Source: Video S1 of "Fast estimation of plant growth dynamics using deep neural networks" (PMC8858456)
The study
The authors apply SLEAP, a neural-network pose tracker made for animals, to time-lapse videos of growing plants and test how well it follows chosen points on shoots, roots and leaves.

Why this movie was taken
It is the Arabidopsis gravitropism case: five Arabidopsis thaliana seedlings, side view, white light, roots between a Petri dish lid and a phytagel block. The dish stood vertical for 10 h, was tilted 90 degrees for 48 min, then returned upright for 8 h; the paper says only images after tilting were used. There is no fluorescent marker. Coloured circles and lines, absent from the first frame shown, are the tracking overlay, apparently one colour per seedling. Each skeleton has 8 points: root tip, midpoints along root and shoot, shoot branching towards the leaves, and leaf tips. Pictures are stated as every 10 min, but this does not fit the 450 frames listed, so timing is uncertain. No clock or scale bar is visible.

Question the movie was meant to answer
How do the seedlings' shoots and roots move and grow over the recording, and how well do the tracked points follow them?

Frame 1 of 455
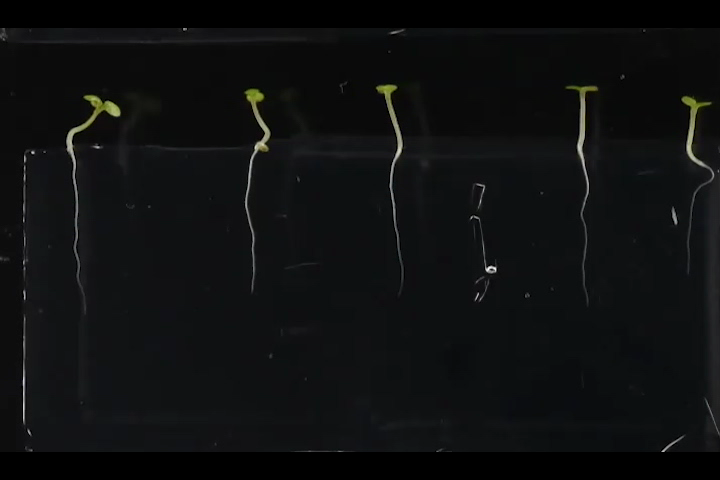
Each of these five light-grown Arabidopsis seedlings is a two-ended gravity-sensing axis, with a primary root growing down between lid and gel and a hypocotyl carrying the cotyledons up into air. From other work, starch-filled amyloplasts settle in the root cap's columella cells, and PIN transporters then send more auxin to the lower flank. There auxin slows elongation, so the root bends down; in the hypocotyl, endodermal amyloplasts sense gravity and auxin promotes elongation on the lower side, so the shoot bends up. Light also guides the shoot and keeps the hypocotyl short.

The 48-min tilt should test this circuit, since a brief stimulus can leave curvature that the tip must correct once upright again.

For now, the seedlings are de-etiolated, with open green cotyledons, and all five roots point broadly downward. Gentle waves along the roots record earlier steering, probably from gravity, touch and circumnutation; the sideways loop near the top of the last seedling's root shows a larger past detour, since corrected. The first hypocotyl leans strongly, and the second seedling apparently keeps its seed coat at the root-shoot junction. No tip shows a sharp right-angle hook, so this frame alone cannot place the tilt.

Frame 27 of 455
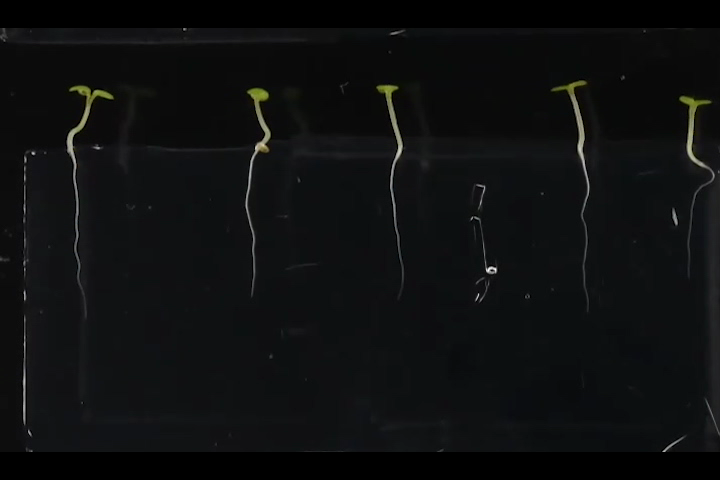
The shoots are reorienting much faster than the roots are lengthening. The first hypocotyl rises from its strong lean, mostly after about frame 10, carrying its cotyledons toward a level pose while the bend at its base largely remains. This fits negative gravitropism: auxin probably gathers on the lower flank, where cells above the base elongate more, although phototropism could contribute.

The fourth hypocotyl does not swing once but in steps. It bends from upright toward the third seedling by about frame 12, partly recovers by frame 19, then bends further, to a lean of roughly 15 degrees. A correction toward vertical would not do this; a reversal within the swing fits circumnutation, in which faster growth moves around the stem, better than a steady light response. The second shoot also moves to and fro, in the opposite sense, while the third barely moves. This argues against one common turning response.

All five root tips advance slightly downward, while the waves and the fifth root's loop stay put, as expected if elongation is confined near the tip. No new hook forms, so the roots show no visible response to a tilt here.

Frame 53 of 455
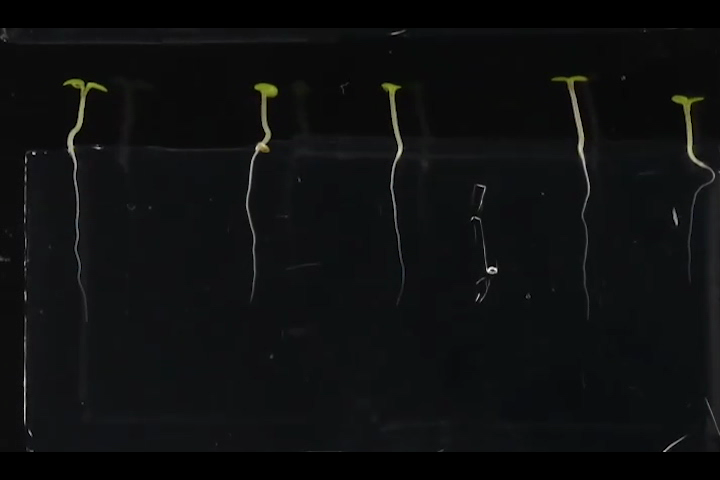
The hypocotyls are still steering individually while growing. The first continues toward vertical, and the second swings from its lean toward the first until its upper part is almost upright, softening the bend above the seed coat. Both changes fit gravitropic correction, probably with faster elongation on the flank that was lower.

The fifth hypocotyl, which had leaned away from the fourth seedling, crosses vertical near frame 30 and leans toward it by about frame 37, then swings part of the way back by about frame 46. Crossing vertical and returning is what overshoot or circumnutation would produce, because growth on one flank outlasts the signal that started it.

The fourth hypocotyl also comes back, from its largest lean near frame 31 to roughly 11 degrees, so it is partly correcting. Meanwhile it lengthens: its cotyledons rise and level. This probably reflects cell expansion driven by turgor and wall loosening; in other work, post-germination growth of the Arabidopsis hypocotyl comes from cell elongation rather than new cells (PMC4526521).

All root tips advance a little further, with older waves fixed behind them. None turns sharply, so there is still no clear root response to a tilt.

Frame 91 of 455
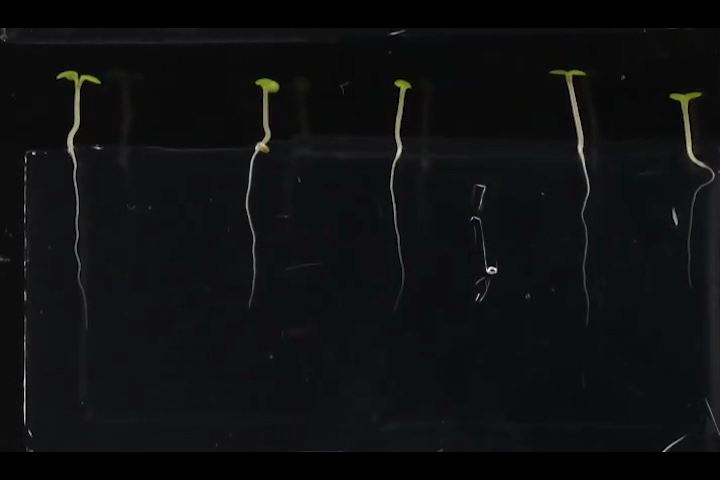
The third hypocotyl now makes the largest swing, from a lean toward the second seedling, through vertical by about frame 80, to a lean toward the fourth. Gravity correction can explain the first part, but crossing vertical suggests overshoot, as auxin-driven growth lags behind sensing, or circumnutation; a reversal later would support either.

The first two hypocotyls instead settle close to upright. The first's upper part reaches vertical by about frame 78 and then holds, while its basal bend persists. In other work on Arabidopsis stems, organs also respond to their own curvature and straighten, and models without this term oscillate (PMC10352312); a similar brake could prevent overshoot here. Basal cells have probably largely stopped elongating, leaving that bend in place.

The fourth hypocotyl keeps lengthening at a nearly constant lean. The fifth still sways: it leans furthest toward the fourth near frame 59, comes back toward vertical by about frame 74, and leans out again by frame 90. A repeated to-and-fro movement fits circumnutation better than a failed correction.

All five roots extend by a small, similar amount. The second root's tip veers gently toward the first seedling, more like ordinary waving than a tilt response.

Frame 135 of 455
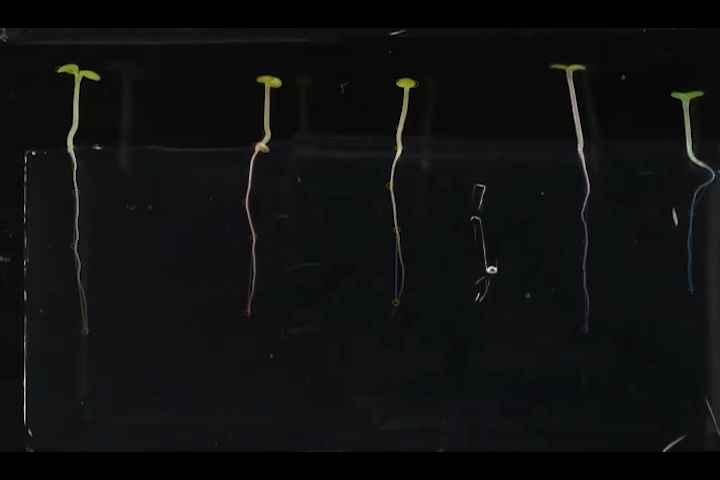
The hypocotyls have mostly moved from steering to nearly straight elongation. The first, second and fourth gain the most height, gradually and with little change in angle, so cells on their opposite flanks are probably expanding almost equally. In the first two that fits shoots already near vertical, while the fourth keeps growing along its old lean, easing it only slightly.

The third still bends, its cotyledons drifting a little further toward the fourth seedling. It shows none of the reversal that would support overshoot or circumnutation, so a light response or uneven growth also remains possible. The fifth makes one more small sway and ends close to where it began.

All five root tips advance. The third continues obliquely toward the second seedling, its faint end now clearly lower than at frame 91. Its newly overlaid tip point sits well above that end, so the tracker has stopped short on thin, dim tissue; the points of the fourth and fifth also sit slightly above the visible ends. The third's straight lower link cuts across the root's curve, so it would underestimate length and miss curvature.

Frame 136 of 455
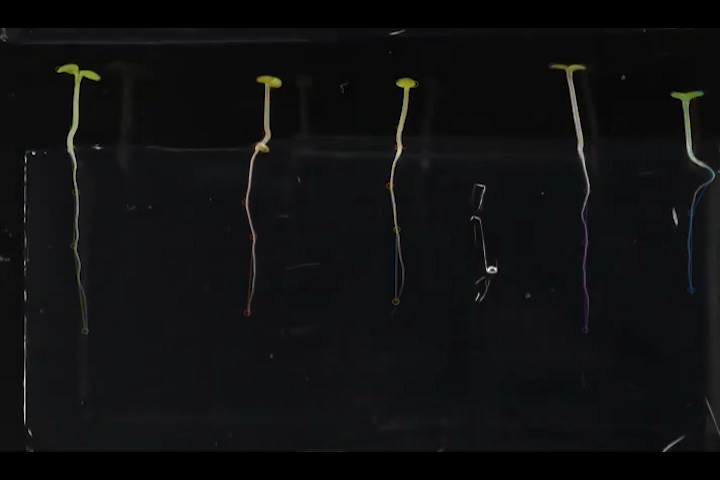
The seedlings do not visibly change over this single frame step: all five hypocotyls keep their angle and height, and the roots keep their paths. Elongation and bending have probably not stopped. They come from slow, turgor-driven wall extension, so the growth in one interval is too small to resolve here, and only longer spans can show it.

The tracked tip points set a practical limit on that reading. The fifth root's point drops very slightly while the third's rises slightly, and because a root tip does not retreat, shifts this small are best treated as tracking jitter rather than growth. In the first root, the tip point sits at the visible end, but the straight link above it cuts across the curved young segment. The tracker therefore locates this tip well while missing the curvature that would record how the root steered.

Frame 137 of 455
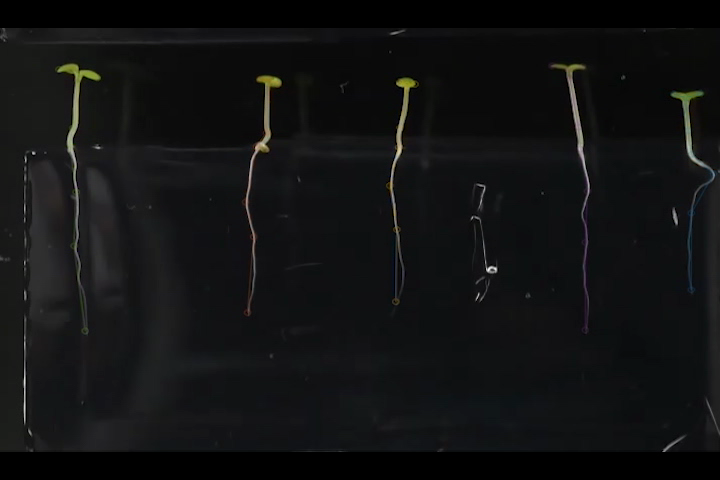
The seedlings again hold their posture: every hypocotyl keeps its angle and the visible roots keep their course. What changes is their surroundings, as blurred, finger-like shapes appear beside the first root, probably the experimenter's hand seen at or reflected in the dish. If the hand is there to tilt the dish, the bending described so far came before the tilt and reflects spontaneous steering and correction of older leans. That would also explain the lack of a root hook, but the frame does not show the dish being turned.

No immediate bending would be expected anyway. In other work, statoliths take about six minutes to report a reorientation in Arabidopsis roots (PMC8070489), and visible curvature must then wait for auxin to redistribute and cell walls to extend unequally.

Small nubs also show along the first root's side. They cannot have grown in one frame, so the changed lighting probably revealed something already there, or they are reflections. The faint streak below that root's tip is not new: it has lain in the same place since the first frame while the tip grew down toward it, so it is probably a reflection and not root.

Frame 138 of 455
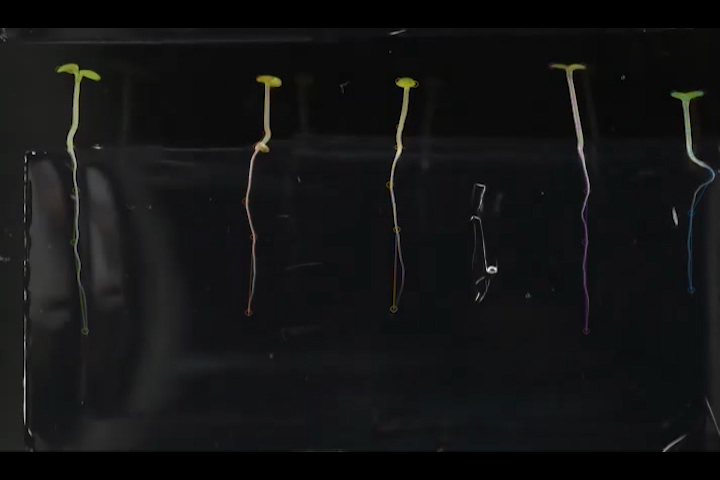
The seedlings show no resolvable growth or bending over this step: all five hypocotyls keep their angle and the root curves keep their shape. The finger-like shapes stay in the same place and look only brighter, and the dish has not turned, so gravity still acts along the same axis and no new gravitropic signal is expected yet. Earlier in the movie each image lasts two frames, so these two may show much the same moment; the hand's stillness therefore says little about how long it stayed or why it is there.

The first root's side nubs persist, so they are not single-frame noise. The third root's tip point now drops after rising at frame 136, while the root itself does not visibly lengthen. The tracker is moving toward an end that was already lower, so this reports a better placement rather than growth. The slightly raised midpoints on the first root are likewise tracking jitter.

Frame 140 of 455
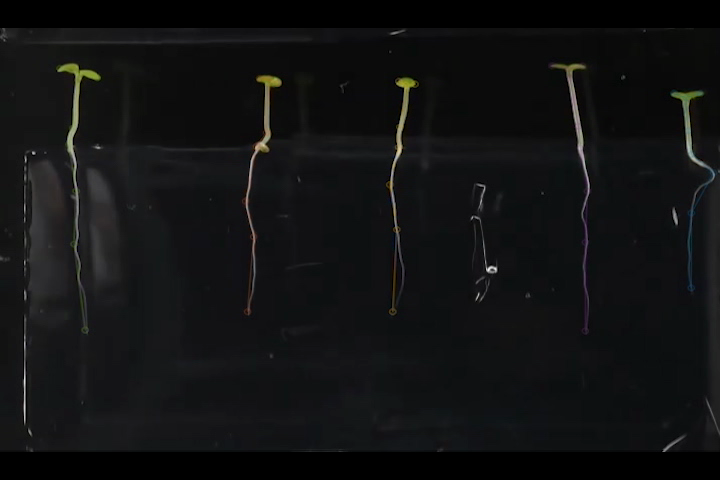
The seedlings still show no resolvable growth or bending. All five hypocotyls hold their angle, including the fourth's old lean, and the root curves stay fixed, as expected for mature root tissue that has stopped elongating. The dish keeps its orientation, so gravity still pulls along the same axis and the columella and endodermal amyloplasts have no new direction to report.

The finger-like shapes fade in place rather than moving away. That fits blending between video frames, while the tracking overlay is being faded in, better than a hand turning the dish, so nothing here ties the hand to the tilt. If frames are being blended, these steps are not independent samples of growth.

The third root's tip point drops again and now lies near the root's faint end, so this shift is the tracker catching up, not rapid growth. The fifth's shifts slightly without matching growth, probably jitter.

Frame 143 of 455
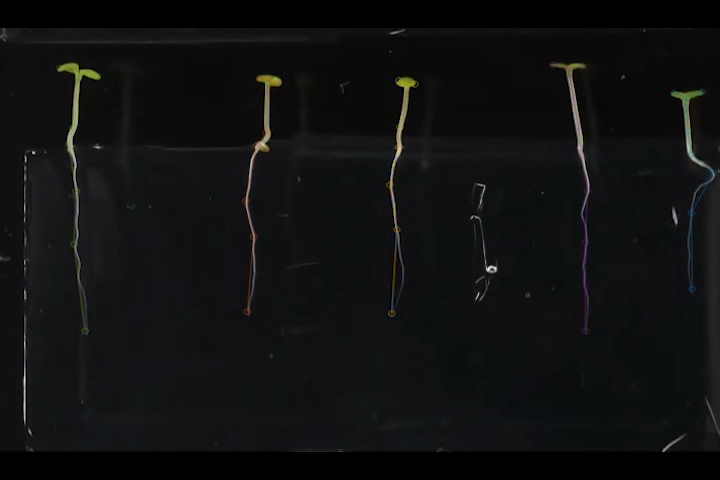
The seedlings still show no growth or bending that can be resolved. All five hypocotyls keep their angles, and the older root curves stay fixed, as expected behind the elongation zone. The dish also remains upright, so the gravity-sensing cells have no new direction to report, and this stillness says nothing about how well they would respond to a tilt.

The finger-like shapes have almost faded without moving, and the first root's side nub dims with them. The nub could be an early lateral root or a clump of root hairs, but it has not grown, and debris lit by the hand's reflected light would look similar. Its dimming with the light favours debris or a reflection.

The third root's tip point drops very slightly again, within tracking jitter, so it does not establish elongation.

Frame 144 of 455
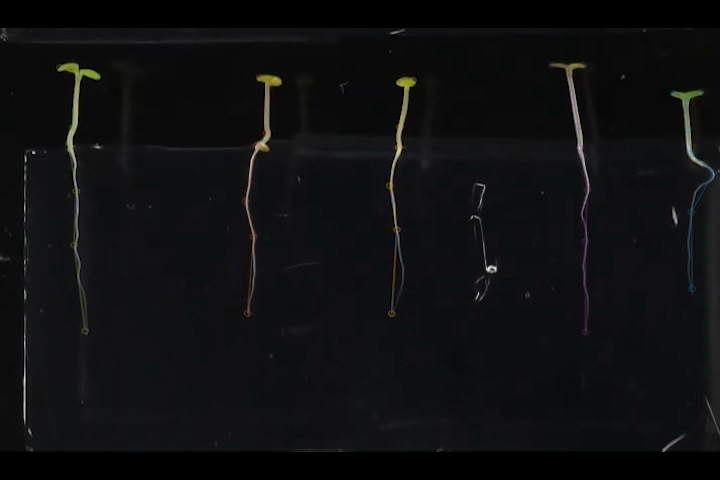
The seedlings again show no resolvable growth or turning: all five hypocotyls keep their angles, the first still upright above its old basal bend, and the visible root curves stay fixed. The dish has not rotated, so neither the root caps nor the shoots face a new gravity direction. With no change in stimulus and only one frame step, this stillness says nothing about whether growth has paused.

The finger-like shapes beside the first root have now gone without any bending accompanying them, so they mark no visible gravitropic event. The side nub has also dimmed to a speck that looks separate from the root. A lateral root could not withdraw like that, so the earlier lateral-root suggestion is now unlikely; debris or a reflection fits better.

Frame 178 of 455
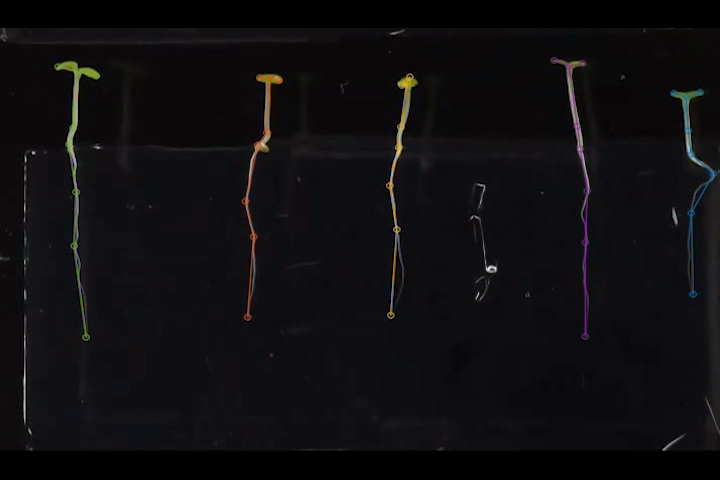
Root growth becomes resolvable again over this longer span, at about the pace seen before, while the hypocotyls hold their posture. Four root tips advance gradually and by similar small amounts. The third's tip point moves so little that it stays within the earlier jitter. Older root bends barely shift as the tips descend, as expected if cells lengthen only in the elongation zone and leave a mature, anchored root behind. Headings stay downward, so nothing suggests an auxin asymmetry strong enough to bend a root.

Among the shoots, the fourth gains a little height along its old lean, the first and second slightly less. The third keeps its lean without the reversal that overshoot or circumnutation might have produced, though a slow swing remains possible.

The faint streak below the first root stays where it was while the tip advances, as a reflection would. The shoot midpoints lie near the hypocotyl bases, so they would miss bending higher up.

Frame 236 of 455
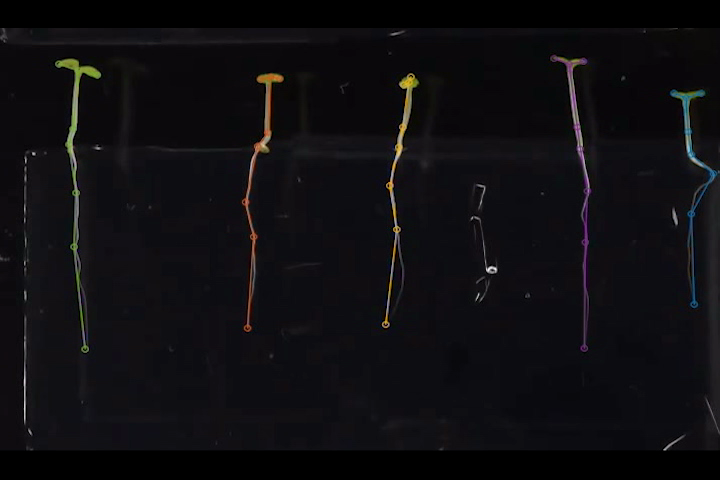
Root elongation is now the main activity, while the hypocotyls stay in a nearly steady posture. All five root tips descend gradually and by similar amounts, the third slightly less, so each elongation zone is probably still being supplied by meristem divisions and driven by turgor. The older bends hold their place behind the tips. The third root, which could not be separated from jitter at frame 178, has clearly grown.

Its tip also drifts toward the second seedling, continuing the sweep of the curve above it. This is probably ordinary waving from touch, circumnutation and gravity correction, because the other roots keep nearly straight downward headings.

The third and fourth hypocotyls keep their leans, so the reversal expected of overshoot or circumnutation is still missing. The paper says it used only images after the tilt. If that applies throughout, some of the early shoot swings may have been recovery, and this quiet phase the settled state, although the differing swing directions still argue against one shared response.

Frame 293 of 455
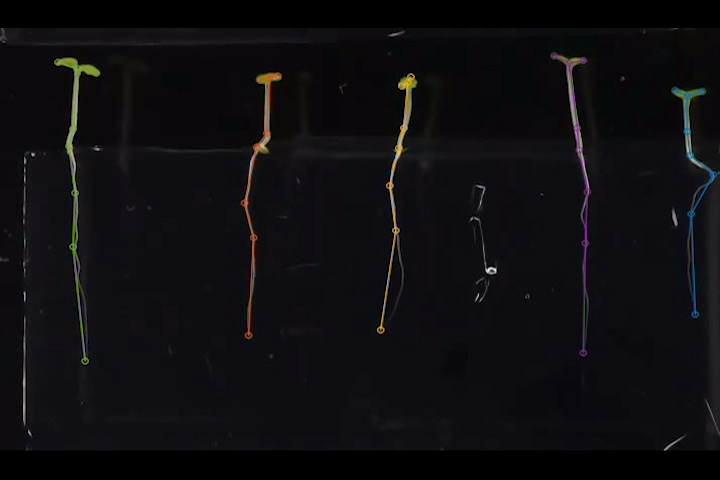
Root elongation continues, but the roots now differ in pace and steering, while the shoots add almost no height. The first and fifth tips descend about twice as far as the third and fourth, with the second closer to the slower pair. All share one dish, so the gap probably reflects differences in meristem output, final cell length or gel contact.

The third root steers most distinctly: its tip point moves toward the second seedling about as far as it descends, extending the old sweep. A gravity-dominated tip should turn back toward vertical, so touch or skewed growth along the surface may be offsetting the columella's auxin signal, although the root is faint near the tracked point. The second root, which once veered toward the first, now heads nearly straight down, consistent with gravitropic correction.

The first and fourth hypocotyls rise very slightly, and the third's lean begins to ease by a degree or two. The fourth and fifth cotyledons lift a little into a shallow V, perhaps from faster growth on the lower side of their petioles; this lift, not hypocotyl growth, explains the fifth's apparent gain in height.

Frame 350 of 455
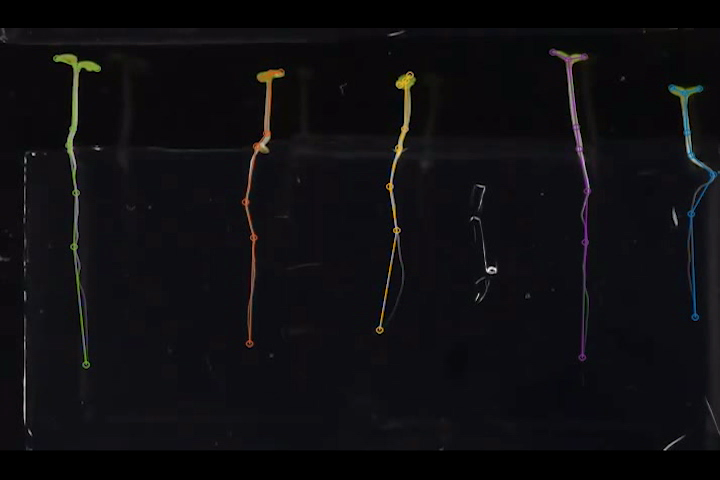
Growth shifts from the roots toward the shoots. Most root tips now advance at about half their earlier pace, while the first, second, fourth and fifth hypocotyls, which had almost stopped rising, gain height again. Because the two ends change in opposite directions, uneven frame timing cannot explain it; a daily rhythm or a change in resource use could.

The second root, one of the slower ones before, now descends further than the first and fourth, with the fifth slightly behind. This change of order weakens my earlier suggestion of lasting differences in meristem output; varying gel contact or tracking error also fits. The third's tip point jumps upward for some frames near frame 325 and returns, a clear tracking error, so its lack of descent says little. The older root curves stay fixed.

The third hypocotyl's lean eases by about four degrees toward the second seedling, so the reversal missing earlier has begun, slowly, as overshoot correction or slow circumnutation would give. The fifth starts to sway, leaning toward the fourth near frame 321, returning by 339 and leaning out again at 350. The second's cotyledon facing the third seedling lifts gradually, suggesting uneven growth in the petiole.

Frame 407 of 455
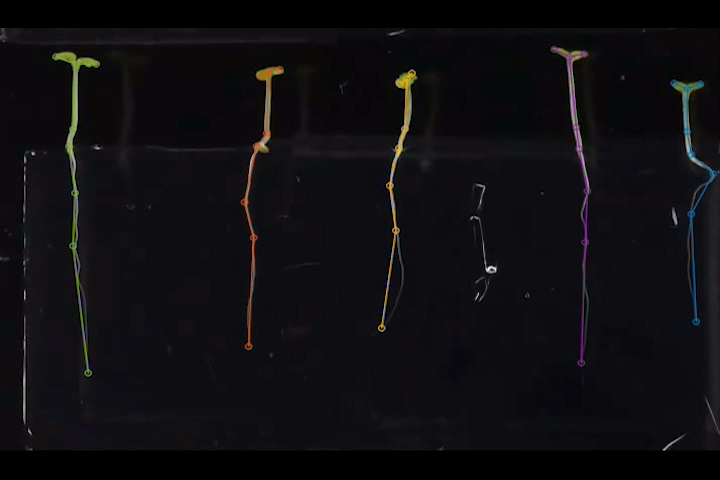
The fifth hypocotyl now sways rhythmically while it lengthens. It leans toward the fourth seedling near frames 372 and 391 and returns toward vertical near 360, 380 and 404, about one cycle every 20 frames. The whole hypocotyl above its base tilts with the cotyledons while its neighbours stay put, so this is not camera shift. It fits circumnutation, in which faster elongation moves around the stem; in a model of growing shoots, such swinging starts once the shoot passes a critical length (PMC8023405). The fifth also gains the most height, and its cotyledons form a slightly deeper V, which fits faster growth on the lower side of the petioles. The first and fourth rise less, the fourth easing its lean by another degree or so.

The roots stay slow. The first descends furthest, the fourth and fifth somewhat less, and the second barely moves after its recent gain, so fixed differences between meristems look still less likely. The third's tip point ends a little higher than it started, but faint root now shows beyond it, still heading toward the second seedling. The tracker has fallen behind the tip; the root has not retreated.

The third shoot holds its reduced lean.

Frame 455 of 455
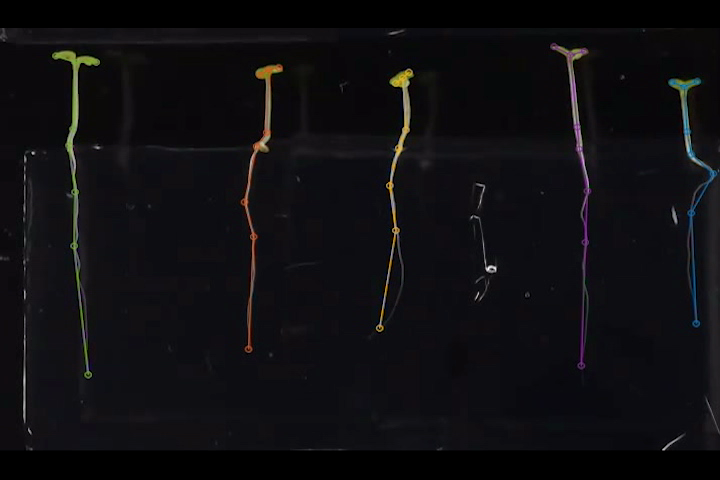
The third hypocotyl bends further back toward the second seedling, mainly after about frame 436, bringing its lean to only a few degrees. Its upper part shifts together with the cotyledons, so this is not tracker jitter. Cells on the flank facing the fourth seedling are probably elongating more. After its earlier passage through vertical, this late return fits slow correction of an overshoot or slow circumnutation, with light also possible.

The fifth hypocotyl keeps swaying and rising: it leans toward the fourth near frames 419 and 447 and comes back near 430 and again by the end. Cycles are slightly longer than before but repeat, which strengthens circumnutation. The fourth rises slightly.

Four root tips still descend slightly and at similar amounts, so the second has resumed and its earlier stall was temporary or mistracked. The third's faint end now lies well beyond its tip point and a little further toward the second seedling, so that root is still growing obliquely while its tracked point stays behind. No root ever formed a sharp hook, so across the movie the tracking records growth and individual shoot steering better than a tilt response, and its straight links miss root curvature.

